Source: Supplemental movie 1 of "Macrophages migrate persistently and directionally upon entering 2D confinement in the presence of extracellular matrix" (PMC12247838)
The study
The authors load mouse bone marrow-derived macrophages into wells punched in a 1% agarose gel in a glass-bottom dish, film cells that enter the narrow space between gel and glass, and test how confinement and the matrix protein fibronectin affect their movement.

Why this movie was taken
It is the media-only condition. The glass is uncoated, and the central well holds plain macrophage medium with no added fibronectin. The cells are functionally wild-type (Ink4a/Arf-null line, conditional Arpc2 allele not deleted). The field is Zone 2, about one field of view (665 µm) out from the edge of the cell well, on the (+) side, which faces the central well. Whether this is the close (1.25 mm) or far (2.5 mm) well is not stated, nor is which image edge faces which well. Single grey panel, apparently relief contrast, 20x air objective; no fluorescent marker is shown. One image every 10 min for 16 h; no clock is printed. Scale bar 100 µm.

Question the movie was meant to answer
How do macrophages move after they come under the agarose when no directional cue is added, and does their movement have any preferred direction?

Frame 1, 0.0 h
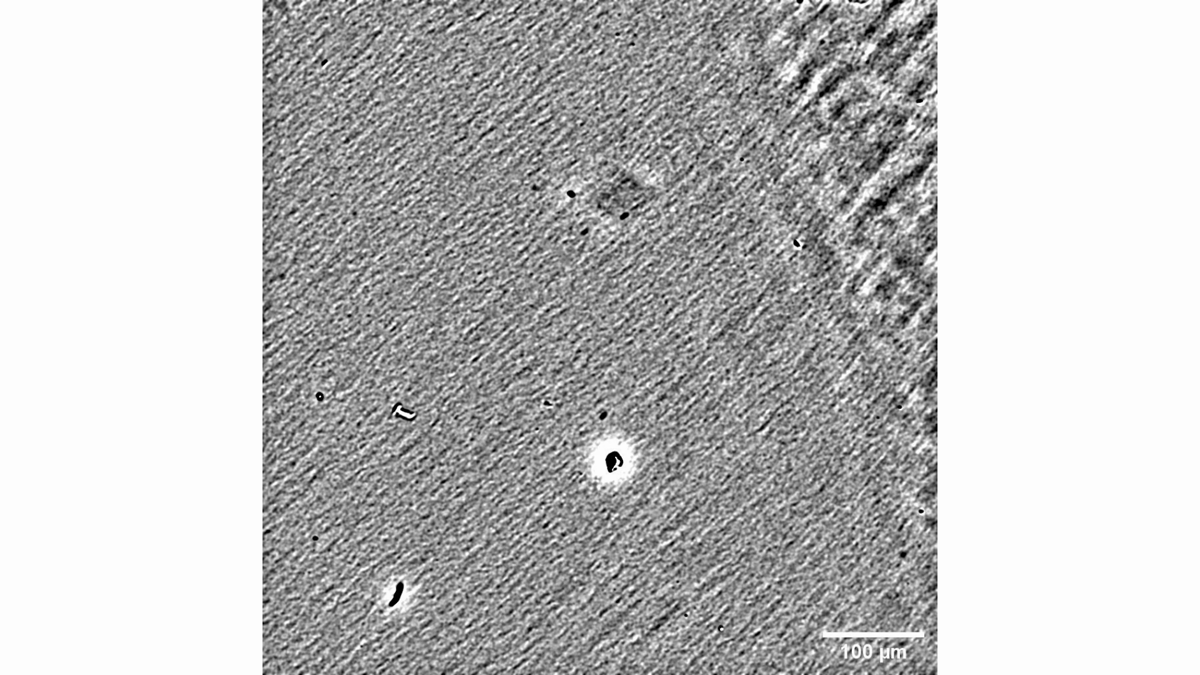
Bone marrow-derived macrophages are about to be tested as explorers of a tight space. To leave their well, they must wedge themselves between bare glass and the underside of a 1% agarose gel, which flattens them. Macrophages usually crawl by pushing out broad lamellipodia, in which the Arp2/3 complex builds branched actin, while integrins grip the surface and myosin II pulls the rear forward. These cells still have Arpc2, so that machinery should be intact. The glass carries no added fibronectin, so any grip probably depends on proteins adsorbed from the medium or made by the cells. With plain medium in the central well, no cue has been deliberately supplied; what remains to be seen is whether the cells wander or still favour one direction, for instance away from their crowded well.

At the start, the invasion has scarcely reached this zone, about 665 µm from the well edge. I see no clearly polarized macrophage and no advancing front. One faint, granular patch roughly 50 µm across might be a thinly spread cell, but could equally be a gel blemish. The compact haloed bodies could be rounded cells or debris; only movement will tell. The coarse texture at one corner is probably gel or glass structure rather than cells.

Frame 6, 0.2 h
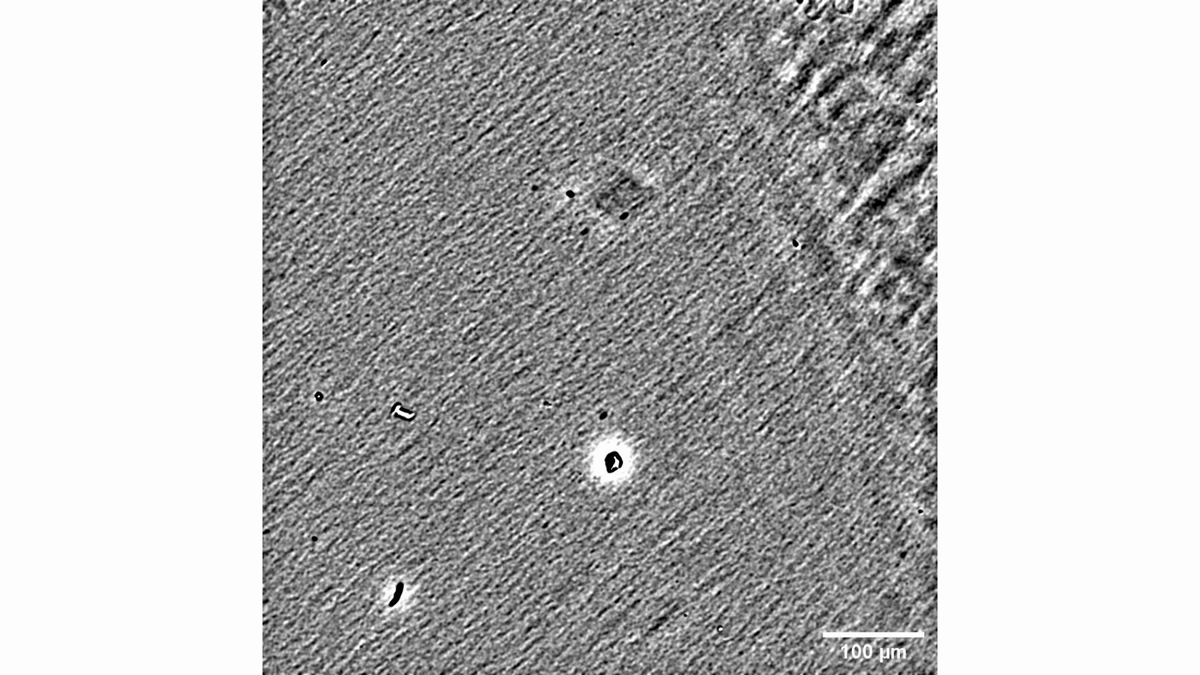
Macrophages are starting to push into this zone under the gel. Beside the coarse texture at the top border, two rounded, sharp-edged lobes now reach about 15-20 µm into view, where at 0.0 h only a sliver of one rim showed. The gel texture next to them has shifted by only about 1 µm, so field movement cannot explain this. They are most likely the leading edges of one or two cells, advancing at more than 1 µm/min. Smooth, rounded margins suit thin lamellae spread by Arp2/3-driven actin assembly, although nothing here reports actin.

The compact haloed bodies and the granular patch keep their positions and outlines. That makes debris or gel blemishes more likely, though one 10-minute interval cannot exclude resting or dead cells. The cell bodies are still beyond the border, and anything entering there must move inward, so there is no preferred direction to read yet.

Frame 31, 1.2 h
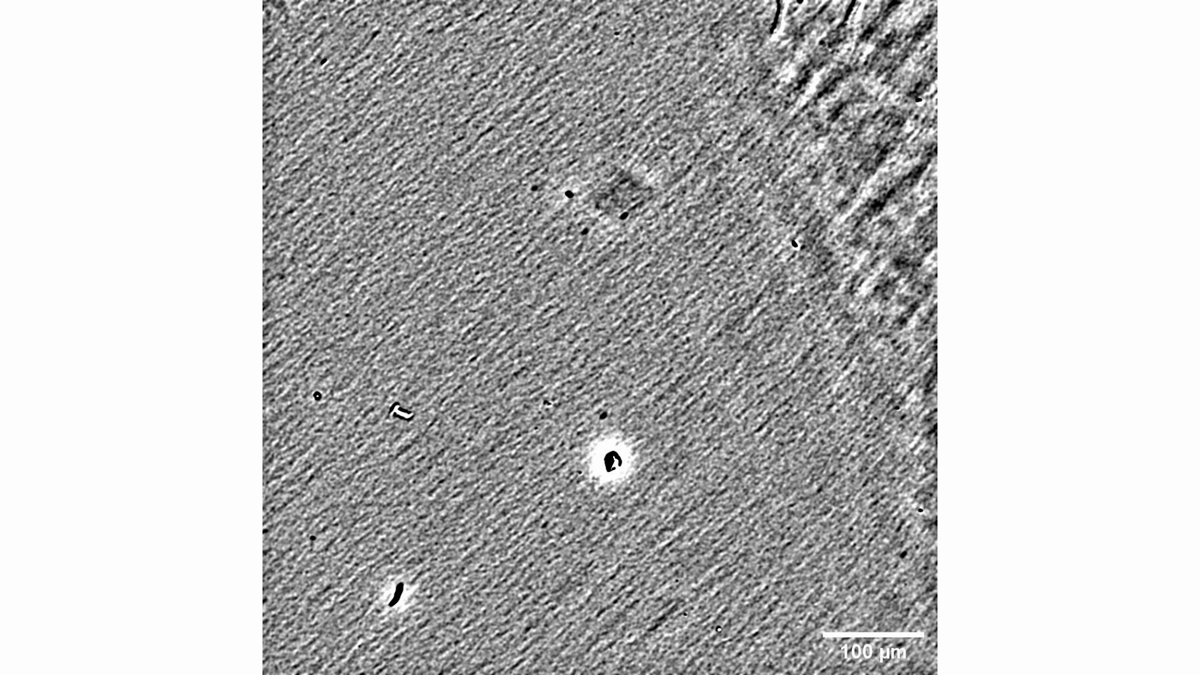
Macrophages probe the gap by extending fronts and pulling some of them back. The two neighbouring fronts at the top border lengthen to about 40 and 50 µm by 0.5 h, one of them ending in a rounded, ruffled tip. The slimmer one then shrinks by some 20 µm at 0.7 h and is out of view by 0.9 h, while the other holds at 55-60 µm and keeps reshaping its end. Loss of a front within 20 minutes would suit a contest between Arp2/3-driven protrusion and myosin-driven retraction on poorly gripped glass. From about 0.7-0.9 h a third front enters farther from the corner and reaches roughly 35 µm by 1.2 h.

The cell bodies remain beyond the border, so these are probing fronts rather than migrating cells. The haloed bodies and granular patch have not moved in an hour and are most likely debris, gel blemishes or dead cells. Directional preference cannot yet be judged.

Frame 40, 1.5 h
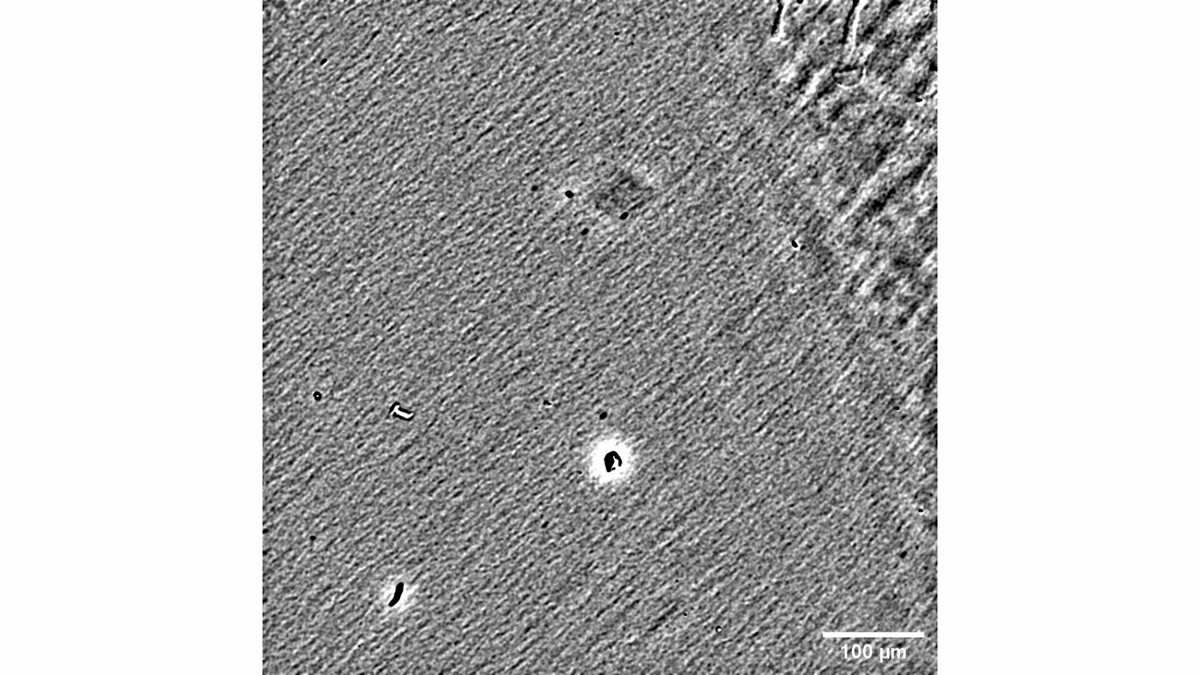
One macrophage at the top border surges ahead. Its front, the long-lived one near the corner, stood about 57 µm inside at 1.2 h and 65 µm at 1.3 h; by 1.5 h it opens a crescent-shaped lamella some 30 µm wide, with its rim almost 90 µm from the border. Most of this gain, over 20 µm, comes in the last 10 minutes. That exceeds the pace expected of a whole crawling macrophage, but is plausible for a thin lamella spreading ahead of the body, probably through Arp2/3-driven actin assembly. The narrow shaft behind the broad end suggests that the rest of the cell is drawn out in the gap.

The outermost front hardly moves over the same half hour, staying near 35-38 µm, so neighbouring cells protrude independently. No cell body is in view, and the isolated bodies and granular patch remain fixed. One inward extension from a border cannot show directional preference.

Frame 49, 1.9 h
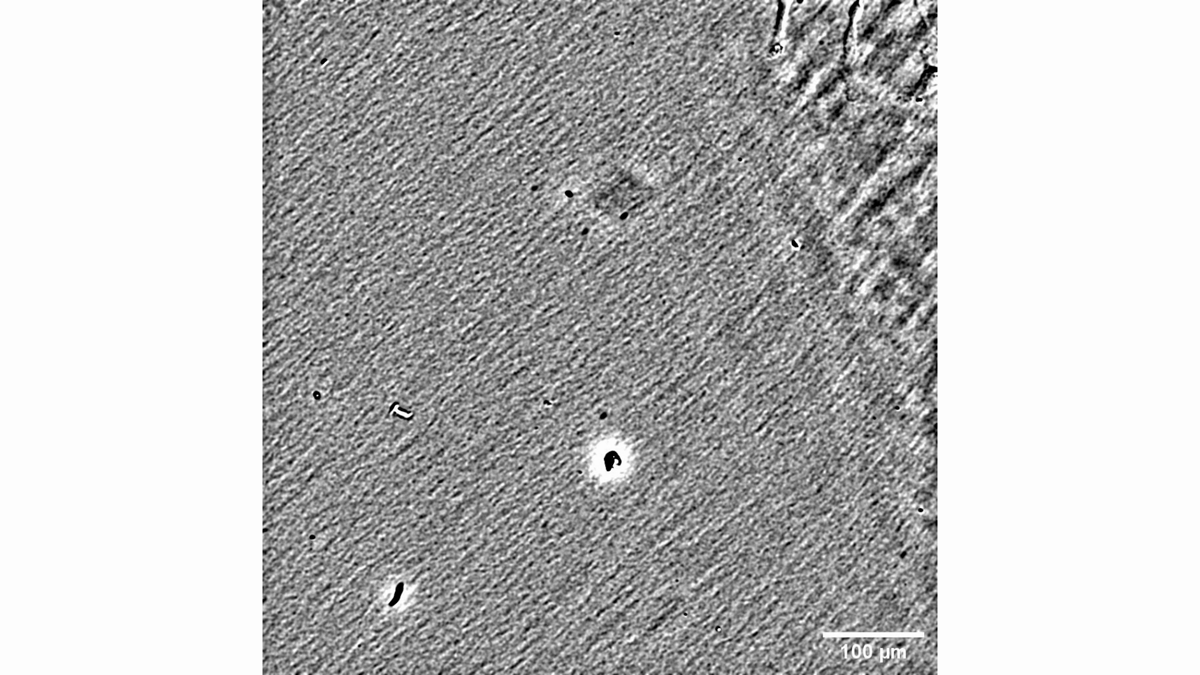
The macrophages keep remodelling their fronts as they push in. The middle cell's crescent is gone by 1.7 h, but the front does not retreat: a narrower, rounded tip about 15 µm wide takes its place and reaches roughly 100 µm from the border by 1.9 h. A broad lamella that collapses while the cell still gains ground suggests that Arp2/3-driven spreading is brief and that only part of it is kept. The outermost front opens a rounded, ruffled end about 20 µm across at 1.7 h, then narrows to a small ring while its tip advances from about 38 to 57 µm.

Another dark-edged cell front comes in from the side border near the corner by 1.7 h, so invasion now has at least three fronts. No whole macrophage is in view, and the isolated bodies have not moved. The fronts enter from two borders along different axes, too early to read a preferred direction.

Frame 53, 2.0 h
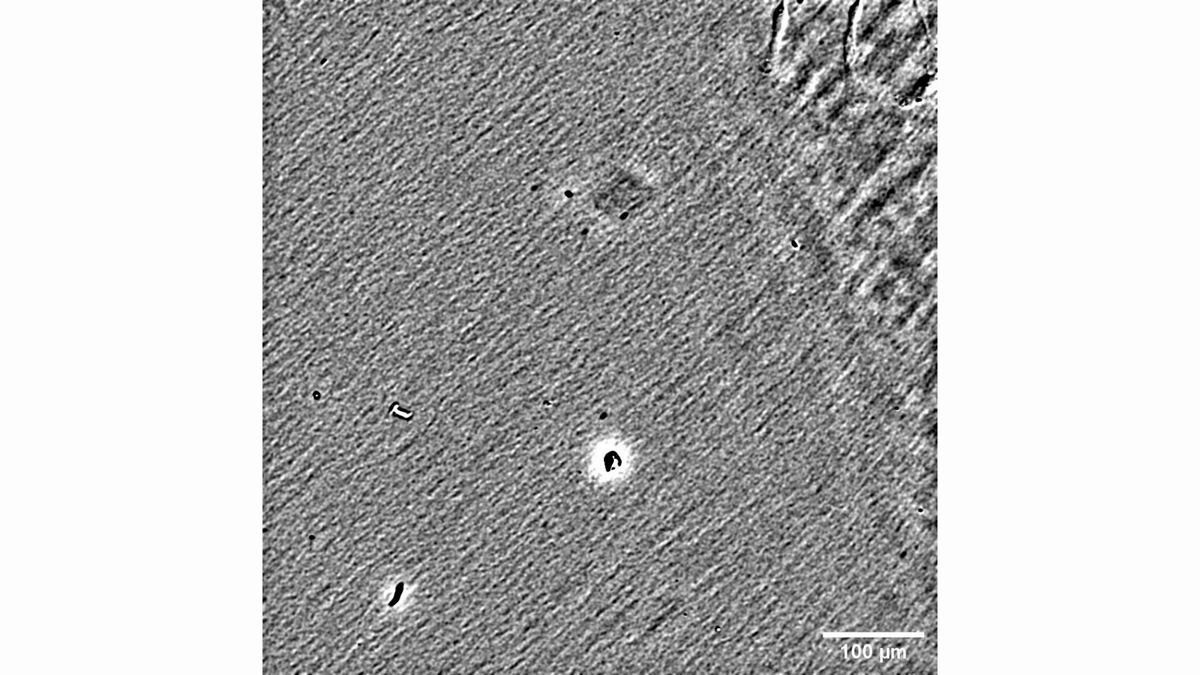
A macrophage is crawling in from the side border near the corner, and its contents now show. A cluster of dark granules with a sharp bright rim has grown inward by roughly 10-20 µm in 10 minutes. Granules behind a refractile edge would suit a macrophage's vacuole-rich body, and that pace is within reach of a fast crawling cell.

The outermost front also lengthens by some 15-20 µm and carries its small ringed tip forward with it. The ring therefore travels with the cell, more like a ruffle than debris fixed to the glass; Arp2/3-driven protrusion is probably extending this margin under the gel. The middle front gains less than 10 µm, so the three fronts still move out of step.

The coarse texture lower along the side border hardly changes, and the isolated bodies stay put. No whole cell has entered the open space, so direction is still unreadable.

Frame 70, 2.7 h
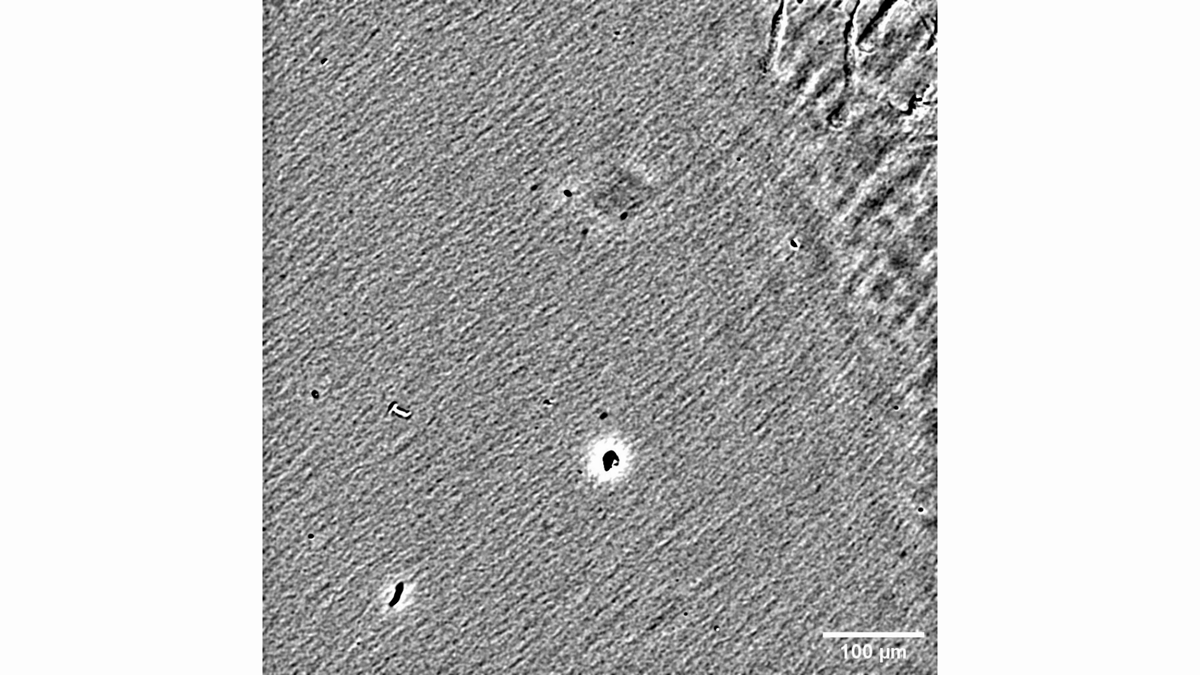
More macrophages are arriving, and their fronts advance and slip by turns. The granular cell at the side border keeps reshaping, puts out a side arm of roughly 15-20 µm by 2.5 h and has partly drawn it back by 2.7 h, with only about 10 µm of net gain. A faint margin a little ahead of it is possibly its thin lamella. Extension and withdrawal at one edge would suit competition between Arp2/3-driven protrusion and myosin-powered retraction where grip is weak, though neither adhesion nor motor activity is visible.

The outermost front slips back some 15 µm by 2.3 h and regains it by 2.7 h. The middle front stalls near 110 µm, then reaches about 130 µm with a ruffled tip at 2.7 h. Between it and the corner, another macrophage comes in from the top border with a rounded front, which is about 35 µm inside by 2.5 h and 50 µm by 2.7 h. No whole cell has entered the open space, so directional preference remains untested.

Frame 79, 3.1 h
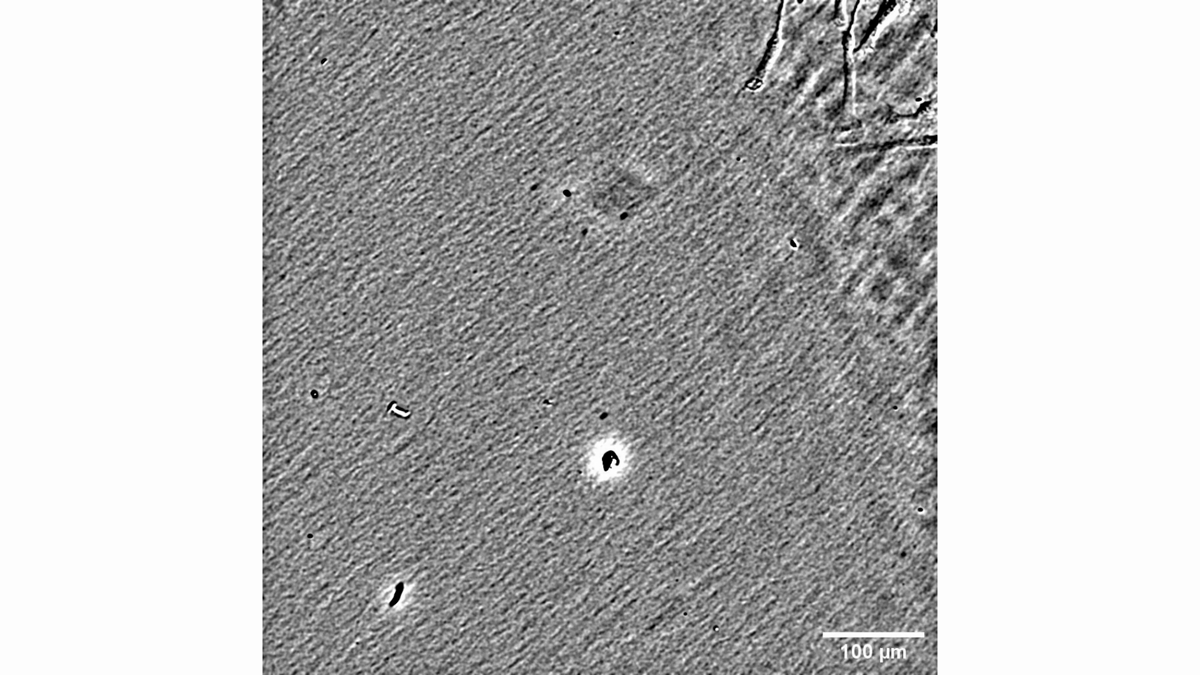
The macrophages now extend long, straight, slender fronts rather than broad lamellipodia. A straight process grows in from the side border, from roughly 30 µm long at 2.7 h to 50 µm at 2.9 h and about 100 µm at 3.1 h. Its last gain, near 5 µm/min, is faster than a macrophage usually crawls, so a thin front is probably racing ahead of a body still out of view. Confinement or weak grip on bare glass might keep it narrow.

The middle front gains little and now ends close to the new process, with a ruffled edge between them. The diagonal newcomer from the top border stalls at 55-60 µm beside the middle cell, and a further slim process comes in alongside by 3.1 h. The outermost front gains roughly 20 µm and again carries a ringed tip, so that ruffle recurs on the same moving front. The granular cell at the side border reshapes with little net advance. No whole macrophage has yet crossed the border, and direction is still unreadable.

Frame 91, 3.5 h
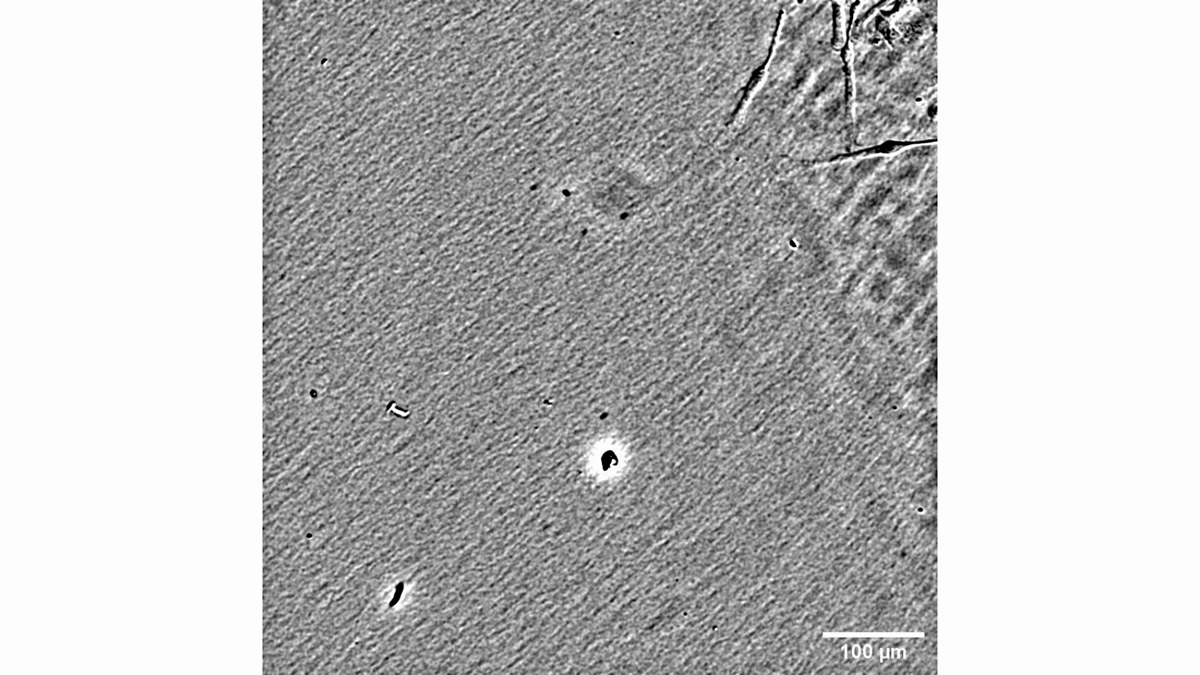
Whole macrophages now come into view as spindles crawling under the gel. The outermost one is about 120 µm long with a thicker middle, probably holding the nucleus. Its ringed tip sharpens to a point and advances some 40-50 µm in 30 minutes, while its rear end comes into view, so it is translocating rather than just stretching.

The process from the side border behaves similarly: a thickened body appears near the border by 3.2 h, then follows the tip inward at roughly 1-2 µm/min. Actin assembly probably drives the narrow front and myosin helps bring up the body; the slim shape might reflect confinement or weak grip on bare glass.

The middle cell's thin process extends until it meets the side-border cell by 3.5 h, while the diagonal newcomer near the corner stops and becomes a ruffled, granular mass. Both clear cells move inward but along different axes, and newcomers must enter inward, so preference remains untested.

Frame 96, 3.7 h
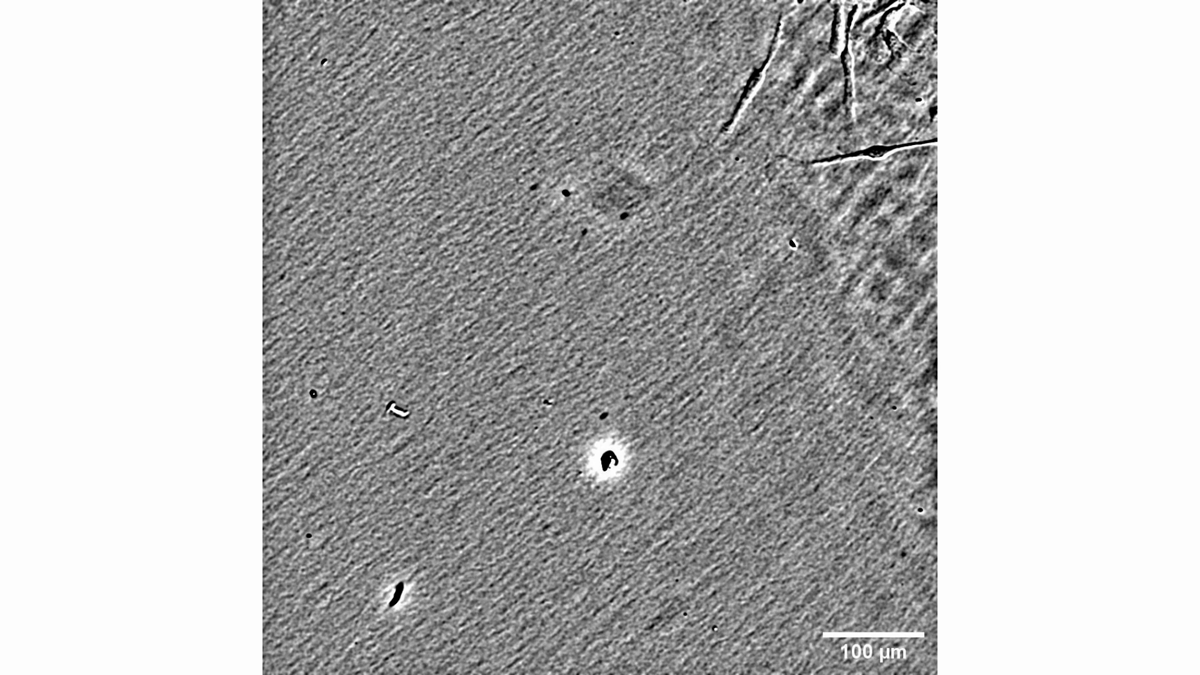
The macrophages keep crawling as slender cells, but their fronts are not equally committed. The cell from the side border advances: its thick body moves inward by roughly 10-12 µm in 10 minutes, about 1 µm/min, and a faint, small curved edge now spreads ahead of its pointed tip. That edge might be a thin lamella built by Arp2/3-driven actin branching. The outermost cell creeps along its own axis, tip and rear both gaining only 5-10 µm, so its faster run has slowed.

The neighbouring process does the opposite, pulling back by roughly 25-30 µm from where it had ended beside the side-border cell. Myosin contraction after poor grip, or repulsion on contact, could explain this, but one event cannot separate them. At the corner, the granular material resolves further into slender outlines, probably another elongated cell.

The texture farther along the side border is unchanged, so entry remains local. The cells still point along different axes, and directional preference stays untested.

